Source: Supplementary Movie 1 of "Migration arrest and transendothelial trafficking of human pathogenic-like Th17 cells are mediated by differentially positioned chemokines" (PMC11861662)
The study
The authors sort CD4+ T cells from the blood of healthy donors into naive cells and memory subgroups that differ in the chemokine receptors CCR6 and CCR2, perfuse each over cultured human endothelial cells in a flow chamber, and film their behaviour.

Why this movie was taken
It is the naive CD4+ T cell example, from one representative donor, in the basic comparison of subgroups; no inhibitor is used. The endothelial layer is primary human umbilical vein endothelial cells (HUVECs) on fibronectin, pretreated with TNF-α for 18–20 h. Single panel, greyscale DIC with a 20× objective; no fluorescent marker. In the assay, shear stress is 0.75 dyne/cm2 for 4 min, then 3 dyne/cm2 for 16 min, at 37 °C; images were acquired at four per second. The printed clock runs from 0 to about 5 min 47 s; which part of the assay this covers is not stated. Flow direction is not stated. Scale bar 100 µm.

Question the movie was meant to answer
How, if at all, do naive CD4+ T cells interact with the activated endothelial layer under flow?

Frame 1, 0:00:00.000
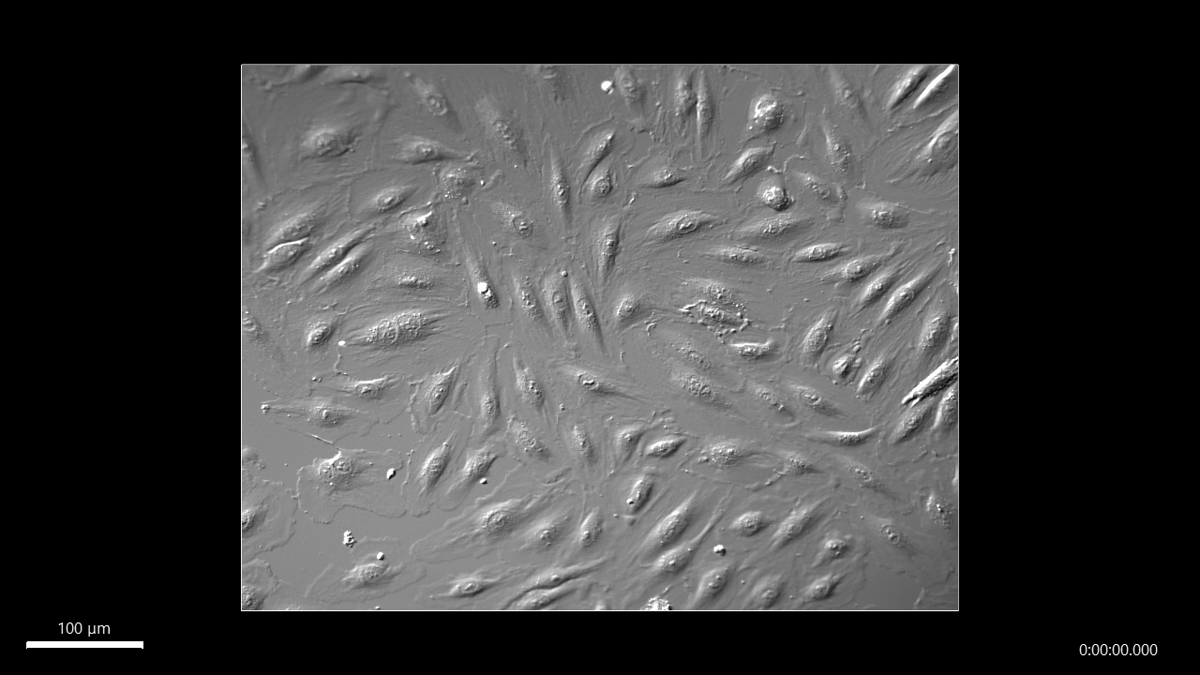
The endothelial cells form the vessel-wall half of an inflammation model. In HUVECs generally, many hours of TNF-α, acting through NF-κB, raise the adhesion molecules VCAM-1 and ICAM-1, with E-selectin usually past its peak, and induce chemokines. A passing T cell is normally slowed by selectins or α4 integrin, rolls while its receptors sample surface-bound chemokine, then arrests if its integrins are activated; it may flatten, crawl and cross the layer. Naive CD4+ T cells are known to carry L-selectin and CCR7, suited to lymph node venules, but few selectin ligands for inflamed endothelium and few inflammatory chemokine receptors. The experiment asks how far along this sequence they get against shear.

At clock zero the HUVECs are attached and thinly spread, with nuclei and granular perinuclear cytoplasm raised above flat margins. Many are spindle-shaped and lie in local swirls without one shared axis, which fits cytokine-driven elongation rather than alignment to flow. Some margins are ruffled, a few cells are rounded and may be detaching or dying, and smooth areas toward one corner could be very thin cytoplasm or gaps. No clear population of adherent T cells is present; the few small, refractile bodies could be isolated lymphocytes or dead-cell remnants, and only their behaviour under flow will tell.

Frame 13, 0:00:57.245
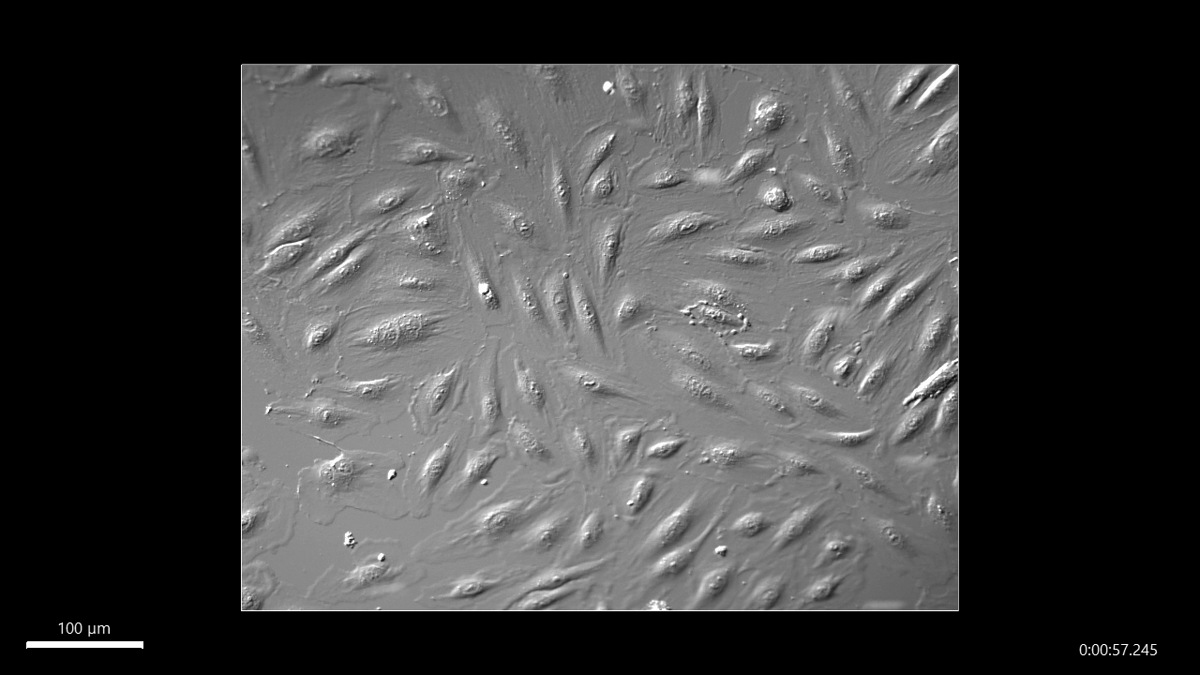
Naive T cells now appear to be passing over the endothelium without stopping. By 57 s several soft, stretched smears lie above the HUVECs, with fainter ones earlier in the interval, and none keeps its place from one sampled moment to the next. They are best read as lymphocytes carried slightly above the focal plane and blurred during exposure. Their shared long axis suggests the line of flow but not its direction. Rolling cells should instead look compact and sharp at the surface, and none is evident, although brief tethers could fall between sampled frames.

The passing cells have therefore formed no lasting bond here, probably because they carry few ligands for endothelial selectins and little active α4 integrin. Delivery may also have only just begun.

Most refractile bodies noted earlier stay put without spreading or crawling, favouring remnants over responding T cells; at least one, beside a broad granular HUVEC, has gone, probably washed away. The HUVECs otherwise hold their shape and attachments.

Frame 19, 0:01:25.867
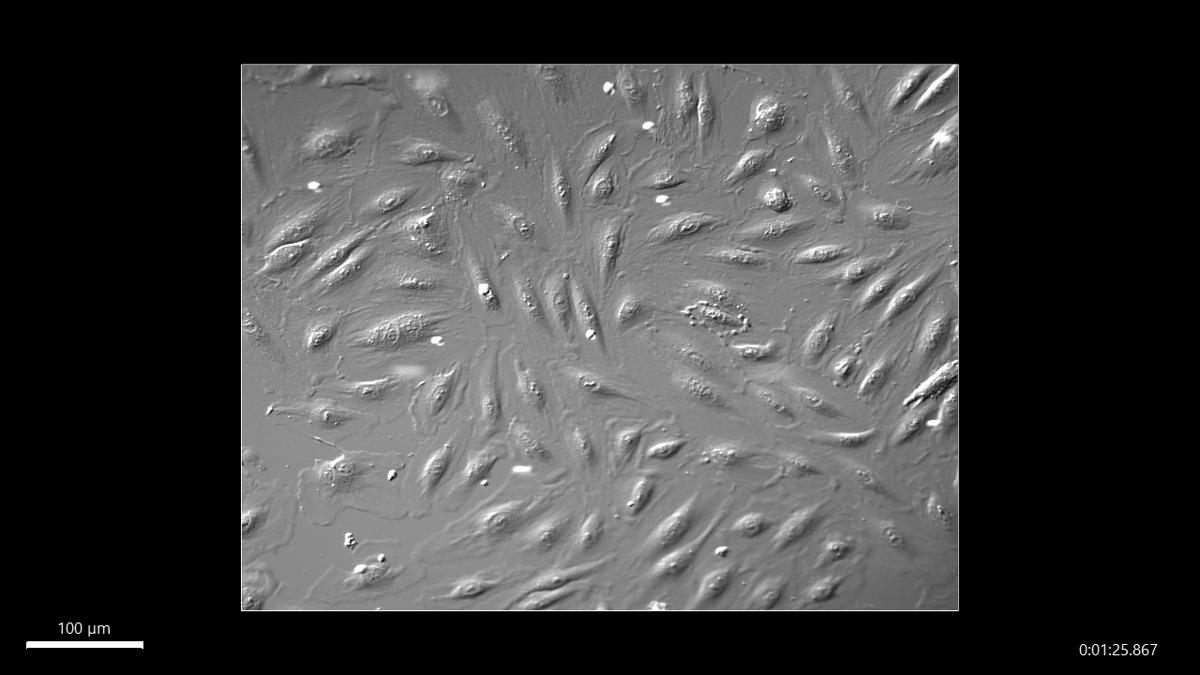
Naive T cells are now reaching the endothelial surface, and some are slowing there, but none has been held for long. By 1:25 several compact, sharply outlined lymphocytes lie over the HUVECs, one of them on the tapered end of a spindle cell, alongside short streaks and blurred smears from cells moving faster or higher up. Similar compact cells appeared singly or in small numbers earlier in the interval, and each had left its position by the next sample, about 5 s later. The new group is therefore too recent to call arrested.

The sharp outlines fit brief tethering or rolling, probably through short-lived selectin or α4 integrin–VCAM-1 bonds that shear breaks before integrins are fully activated. Cells drifting slowly along the wall without bonds could look similar. The greater number probably reflects denser T cell delivery, since the HUVECs look unchanged. No T cell has visibly spread or crawled.

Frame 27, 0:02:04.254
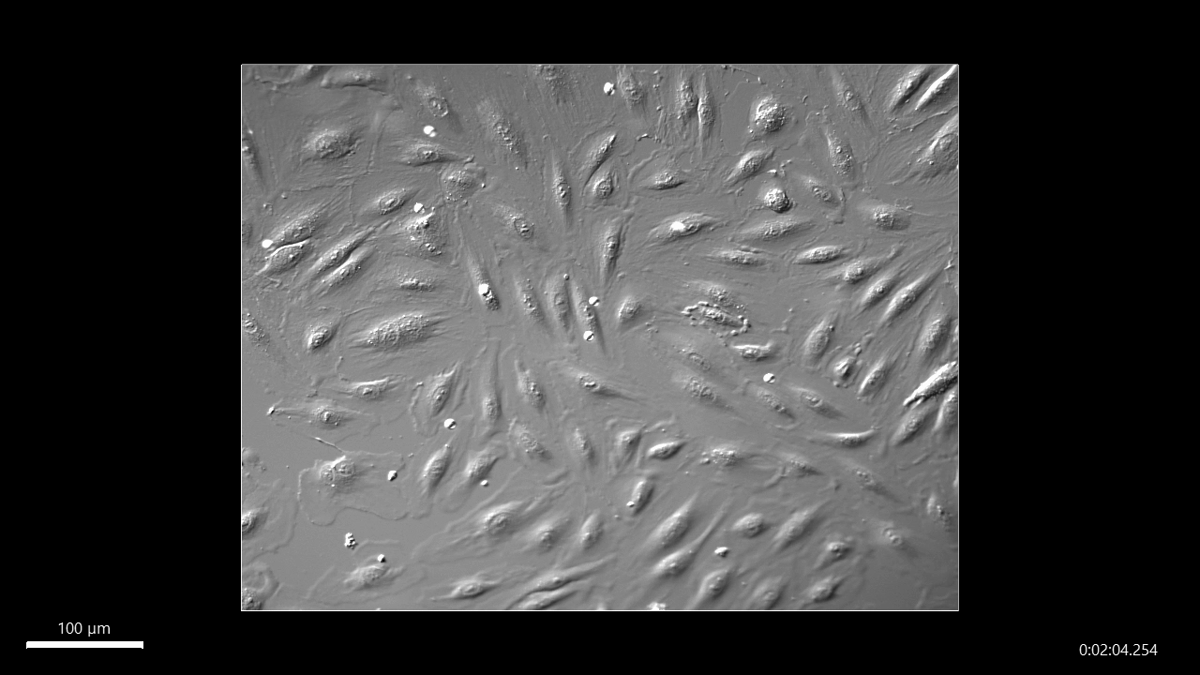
Most naive T cells still touch the endothelium and leave, but two now seem to be held. The lymphocyte over the tapered end of a spindle HUVEC at 1:25 is still there at 2:04, about 38 s later. A second compact cell, absent at 1:45, appears beside a granular HUVEC by about 1:50 and has kept its place for roughly 15 s. If these are live T cells, bonds strong enough to resist shear have formed, probably α4β1 on VCAM-1 or LFA-1 on ICAM-1; a trapped or dying cell could also stay put. The bright body on a nearby spindle HUVEC is not a capture, because it was already there at clock zero.

Both held cells remain rounded and bright, about 10 µm across, with no visible flattening or crawling, so arrest has not yet progressed. Elsewhere, compact lymphocytes occupy new positions at nearly every sample, consistent with brief tethers, rolling or near-wall drift. Their outlines are mostly sharp at 2:04, suggesting slow passage close to the surface. The HUVECs show no clear response.

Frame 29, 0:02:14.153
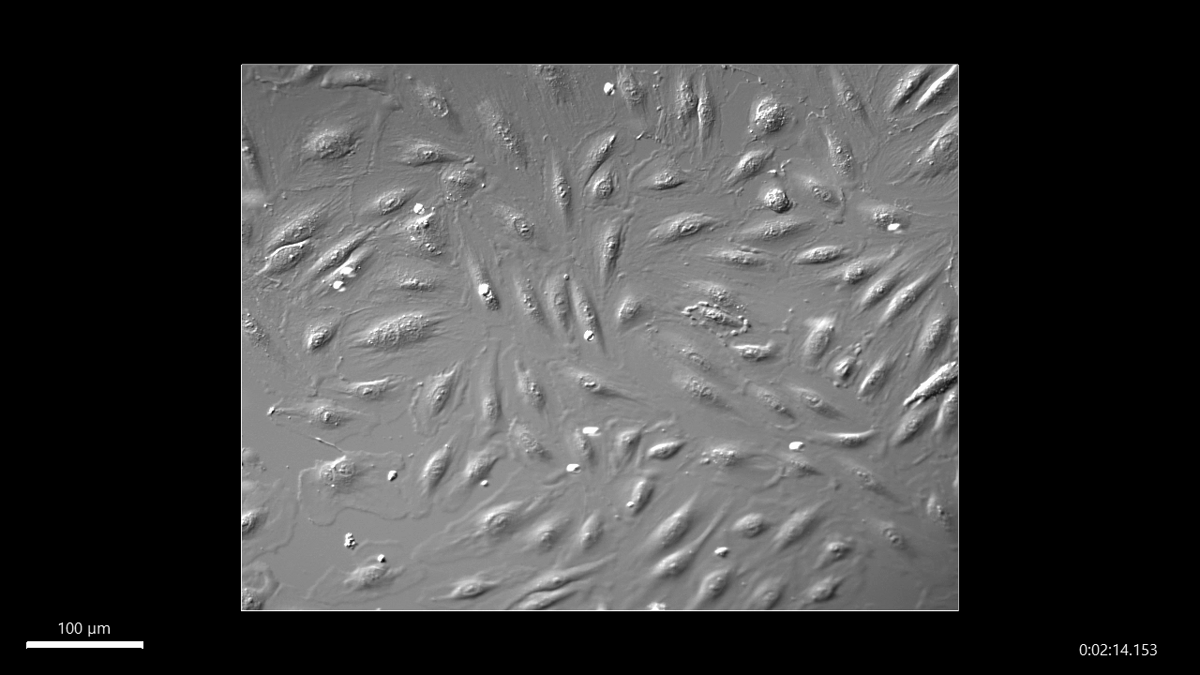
Naive T cells keep making contact with the endothelium and losing it, while only two stay held. About half a dozen compact cells present at 2:04, including one over the body of a spindle HUVEC and another close to a held cell, have left by 2:09. Different cells replace them, and these have also left their positions by 2:14. The newcomers range from sharp and rounded to stretched or blurred, as expected if some briefly tether or roll while others drift past. Their identities cannot be followed across the roughly 5 s gaps.

The lymphocyte on the tapered HUVEC has now stayed for nearly 50 s, and the cell beside the granular HUVEC for nearly 25 s. Neither visibly flattens or crawls yet. This fits bonds that resist shear without the chemokine-driven polarization needed for migration, though dying or trapped cells remain possible. Neighbouring cells' different fates on the same HUVEC suggest that T cell state, or very local ligand density, limits capture.

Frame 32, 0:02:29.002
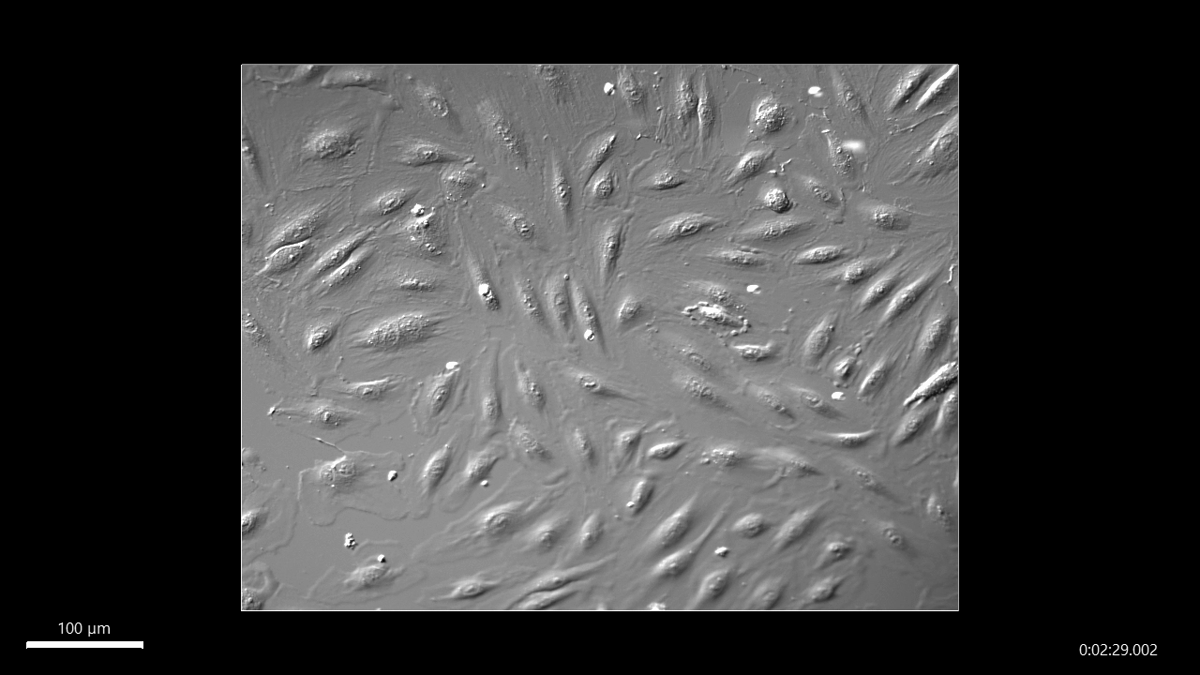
Naive T cells continue to reach the endothelium without building up on it, but one of the two held cells now starts to respond. The T cell beside the granular HUVEC, round at 2:14, becomes uneven by 2:24; by 2:29 its outline has broadened by roughly a third and it has edged a micrometre or two toward that HUVEC. After about 40 s of arrest this looks like the start of spreading, which would need integrin bonds that signal to the cytoskeleton, though loss of shape in a dying cell is possible. The lymphocyte on the tapered HUVEC, held for just over a minute, is still round.

Elsewhere capture remains inefficient. The compact lymphocytes present at 2:14 have left their positions by 2:19, and each later group is replaced by the next sample. Even the T cell apparently lying over a rounded, granular HUVEC at 2:19 is gone by 2:24. One compact cell at 2:19 lies about 20 µm from a 2:14 position along the flow axis; this could be slow rolling or simply a different cell, and neither site is occupied at 2:24. No new cell joins the held ones, which favours rare capture over gradual recruitment.

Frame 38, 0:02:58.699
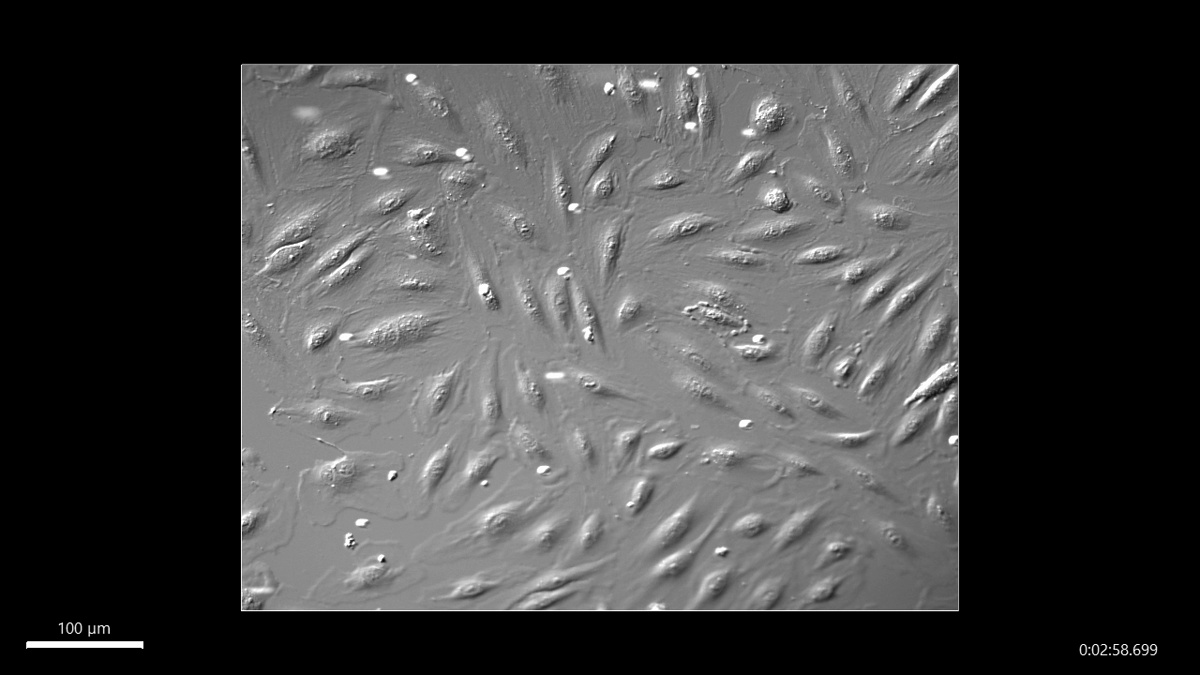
Both held naive T cells now spread and polarize, so arrest is progressing even though almost no other cell is captured. The lymphocyte on the tapered HUVEC, round at 2:29, stretches from about 10 to 16 µm by 2:58 and gains irregular projections while keeping its place; it has been held for about 93 s. The cell beside the granular HUVEC loses its round form by 2:34, elongates to about 15 µm and slides a further 4 µm onto that HUVEC's margin, close to 8 µm/min. Such steady shape change under constant flow fits integrin-supported spreading and crawling better than a trapped or inert body, so these rare cells probably received an activating signal. A dying cell can also change shape.

Naive T cells also reach the endothelium in larger numbers: after fewer cells at 2:44–2:49, nearly twenty lie over the HUVECs at 2:58, with a few streaks from faster cells. This probably reflects uneven delivery, because nearly all mobile sites change between samples. The HUVEC just below the rounded, granular one shows this: a streaked T cell passes its edge at 2:49, the site is empty at 2:54, and a compact cell lies there at 2:58. Separate visits to one site fit weak tethers or near-wall drift.

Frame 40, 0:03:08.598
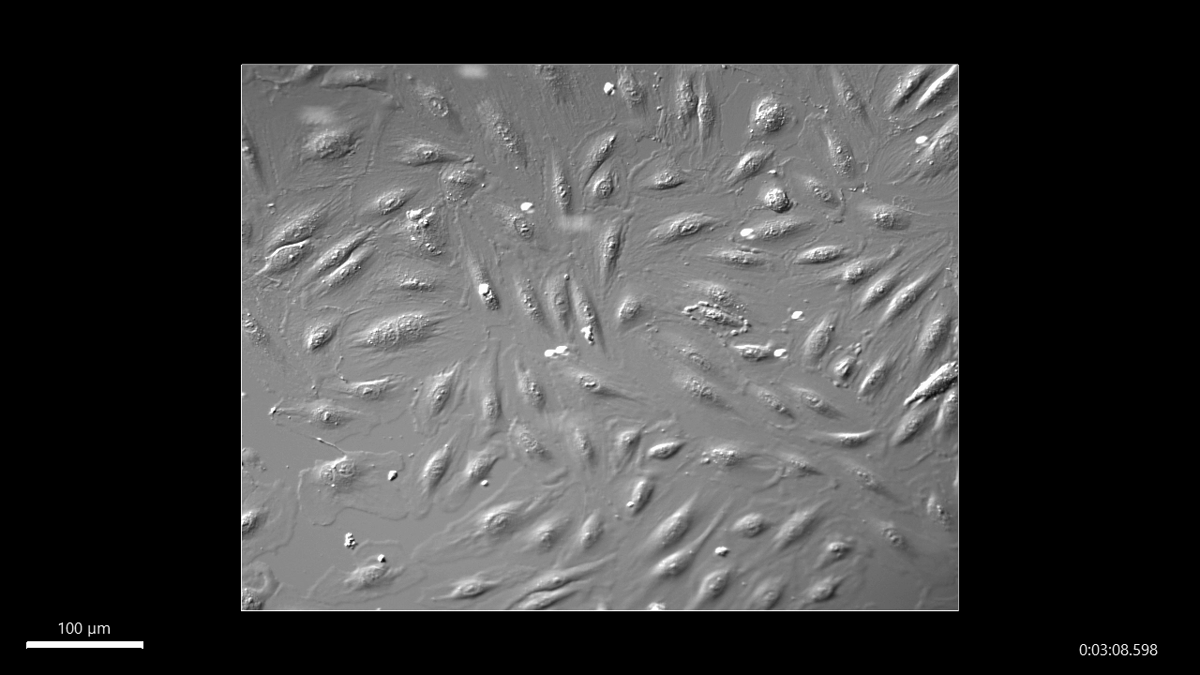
The unusually large group of naive T cells seen at 2:58 failed the retention test. All the mobile cells had left their positions by 3:03, when a similar number occupied other sites, and those had gone by 3:08. Fewer than ten compact cells remain over the HUVECs at 3:08, while blurred smears show others passing higher in the stream. Contact number therefore follows delivery, and more contacts do not produce more arrests, which argues that adhesion rather than supply is limiting.

One T cell near a HUVEC nucleus may have moved about 30 µm along the flow axis between 3:03 and 3:08. If it is the same cell, about 6 µm/s fits slow rolling, probably on selectin or α4 integrin bonds, though a newcomer could look identical. Two touching lymphocytes near the spindle HUVECs are new at 3:08, so their retention is untested.

The lymphocyte on the tapered HUVEC, held for about 103 s, keeps spreading: it is now nearly 19 µm long and pushes a side arm out of its elongated body. The second held cell lies stretched along the edge of the granular HUVEC. Neither shows that it is crossing the layer.

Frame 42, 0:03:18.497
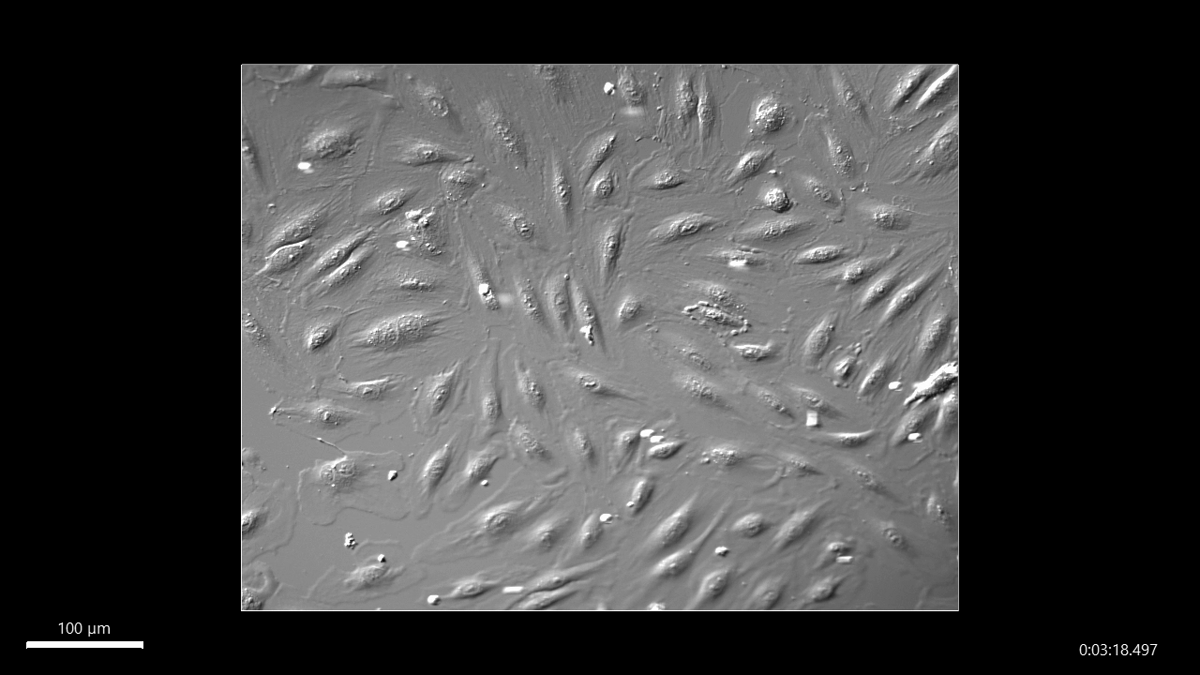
Naive T cells still sample the endothelium without accumulating on it, while the two arrested cells keep changing shape. The touching pair new at 3:08 had left by 3:13, along with the other mobile cells, so contact between two lymphocytes did not stabilise them against shear. The 3:13 group was in turn replaced by at least a dozen cells at 3:18. These include another close pair beside a small HUVEC, too far off the flow axis to be the earlier pair displaced downstream. Some newcomers are compact, while others are drawn into short streaks, so slow contact or rolling probably coexists with faster near-wall transport.

The lymphocyte on the tapered HUVEC, held for about 113 s, is now about 20 µm long with an arm out to one side, and covers nearly twice the area it did when round. Its centre has hardly moved, so it is spreading more than travelling. The second held cell stays elongated on the margin of the granular HUVEC. Near the field's edge, one spindle HUVEC looks brighter and more irregular at 3:18; it may be retracting, or T cells may be lying over it. The other HUVECs look unchanged, giving no sign that the layer is becoming more adhesive.

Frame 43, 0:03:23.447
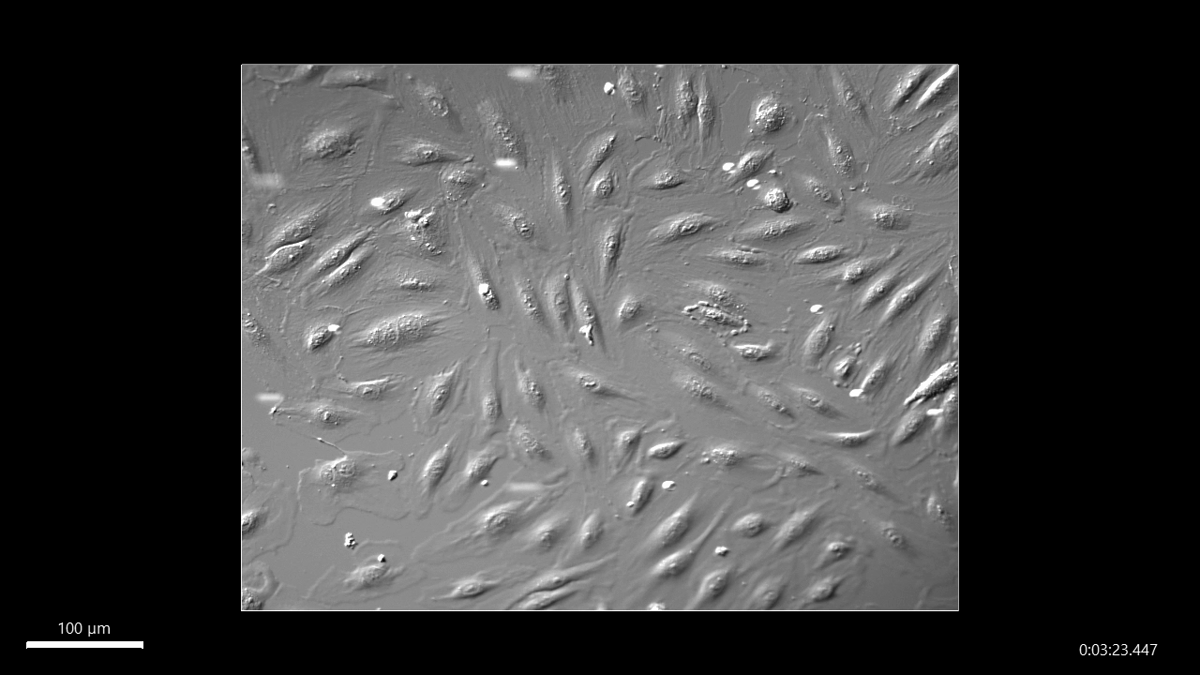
Naive T cells again lose their contacts with the endothelium and are replaced, so the balance still favours release. The mobile cells at 3:18, including the close pair beside a small HUVEC, have left by 3:23. About seven compact cells occupy new sites, including one over the end of an oval HUVEC's nuclear region and another against a small, rounded HUVEC. Several stretched or blurred cells are passing at the same time, so the slow cells are probably tethering or rolling briefly while others move faster or higher in the stream. These newcomers have not yet been tested for retention.

The lymphocyte on the tapered HUVEC, held for about 118 s, remains about 20 µm long and two-armed, one arm along the HUVEC and one out to its side, as a spread cell probing its surroundings might be. The second held cell is still stretched along the granular HUVEC.

The spindle HUVEC near the field's edge has regained its smooth, narrow outline, so its bright irregularity at 3:18 was probably T cells passing over it rather than retraction.

